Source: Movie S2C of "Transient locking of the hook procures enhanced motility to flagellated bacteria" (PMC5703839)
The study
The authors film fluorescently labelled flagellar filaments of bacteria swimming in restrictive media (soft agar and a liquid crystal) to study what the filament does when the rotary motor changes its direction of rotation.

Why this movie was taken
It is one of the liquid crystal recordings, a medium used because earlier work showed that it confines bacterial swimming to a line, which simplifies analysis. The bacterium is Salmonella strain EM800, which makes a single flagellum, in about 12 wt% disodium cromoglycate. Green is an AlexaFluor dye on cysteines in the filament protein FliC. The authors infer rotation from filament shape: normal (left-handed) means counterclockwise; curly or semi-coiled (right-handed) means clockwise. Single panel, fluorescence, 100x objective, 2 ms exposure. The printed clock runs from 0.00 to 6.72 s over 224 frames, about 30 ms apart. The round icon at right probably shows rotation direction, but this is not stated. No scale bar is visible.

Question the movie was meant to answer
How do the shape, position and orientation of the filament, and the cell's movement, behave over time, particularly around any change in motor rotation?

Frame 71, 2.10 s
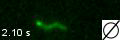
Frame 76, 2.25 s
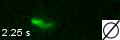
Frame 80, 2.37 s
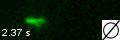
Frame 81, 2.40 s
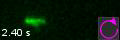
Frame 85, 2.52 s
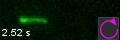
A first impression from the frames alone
A travelling fold, starting at the motor end, may carry the filament past the body. Seen: a bright compact spot forms at the leading end and grows into a segment with about twice the signal per length while total signal hardly changes. The tail is drawn in more than twice as far as the front advances, a side lobe slides forward and vanishes, and the bright part ends as a shrinking front segment with a single-density strand behind it. Inference: two strands lie side by side joined by a moving bend, as in a rope pulled around a corner. This order of events is harder to get from uniform tight coiling, which should stay dense along its length. A semi-coil winding around the body and then uncoiling is still possible because individual turns are unresolved.

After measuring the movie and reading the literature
Flagellum flips sides by a travelling fold
In this recording the bacterium's tail is folded back near its base and the fold runs out to the tip, dragging the loose end past the base like a rope pulled around a corner, which the paper already describes.

At the end of its first run this Salmonella cell stops and its single flagellar filament changes sides. The first reader proposed a fold that starts at the motor end and travels along the filament. In this one event the pixels support that, and the source paper already says it.

A bright spot forms at the leading end at frame 69, lengthens, and by frame 87 has shrunk away at the front, leaving a straight, finely rippled strand. The bright level, 1292 +/- 37, is close to the sum of the levels before (581) and after (758), as two strands side by side would give. The front moves at -1.23, the base side at +0.45 and the tail tip at -2.89 pixels per frame; a rope bent at a moving fold requires -2.91 for the tip. Summed length stays at 34.2 +/- 0.9 pixels. A two-strand model fits far better than uniform or linearly graded density. One point needs trimming: total signal rises 20-25% and stays up, perhaps from focus.

In S2A the U-shaped filament is plainly resolved and the same fit gives similar speeds. Both S2B reversals show a bent C or U, and S4C gives the same kind of wedge, more slowly. S3A and S4A, without a full reversal, lack it, as do the runs and second pause here. The numbers do not carry over everywhere. The two-strand fit wins clearly in 2 of 5 reversals, weakly in one, fails on the second in S2B, and in S4C loses to a linear gradient. The S4C cell has a faint visible body that the model leaves out, and a ring-like outline there could be strands beside the body or a loop around it. The rope description is therefore shown for S2C and S2A only.

Winding of a semi-coil around the body, known in other bacteria, remains at about 5%. Untested are the position of the unlabelled body in S2C and the cause of the bend: a locked hook, as the authors argue, or the junction of two helical shapes.

The paper describes the filament as dramatically bent on itself, its distal end winding up behind the bend, and names S2C as an example. Figure 3 shows it and Figure 5 draws two strands joined by a bend; Figure 6 shows only the other two outcomes. What remains is a measurement that confirms the published description in two movies. The result is real and ordinary for this paper.

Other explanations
1. Semi-coil winding round the body, then uncoiling (about 0.05 for S2C). For: turns unresolved here; known in other bacteria; S4C frames 222-240 show a ring-like outline over the faint body, which could be two strands flanking it or a loop round it. Against: a coil has no reason to give the sum of two strand levels or v_tip = 2 v_bend - v_base; S2A shows an open U.
2. Uniform tightening (<0.01) or smoothly graded density (about 0.01). Against in S2C and S2A: much worse fits. For: linear density fits S4C and S2B second event better.
3. Focus, tilt or display artefact (<0.01 for the pattern). It probably explains the 20-25% rise, not the moving step.
4. Cause of the bend: locked hook (authors) versus the bend at the polymorphic junction (Kuhn et al., discussed and rejected by the authors). Not separable here.

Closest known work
Nearest: PMC5703839 (source; main text, figures 3-6 and supplement read): same event, same fold reading; what is left is only the intensity and speed measurement.
PMC5711944 (opened, passages; P. putida): wrapping starts with strong bending near the attachment, then the bundle coils around the body; differs in ending wrapped.
PMC6158295 (opened, passages; H. suis): bundles flip back and wrap around the body.
PMC7522084 (opened, passages; E. coli forward/backward swimming): lists wrapping species; no travelling fold in the passages read.
PMC6299084, PMC7326100: openings only. Kuhn et al. on S. putrefaciens was not found by search; known here through citing papers.

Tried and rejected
Constant total signal: not upheld, rises 20-25%. Free-density fit per frame: degenerate when the dense part is short, replaced by shared densities. First length script picked up the clock; lengths discarded. Rope fit of the other three reversals: S2B first weak; S2B second collapsed (L 2.4 px, worse than uniform by 88 and than linear by 291); S4C better than uniform by 1589 but worse than linear by 174. So a common fold speed was dropped. Second pause in S2C (frames 161-168): small bright spot at the right end, no doubling.

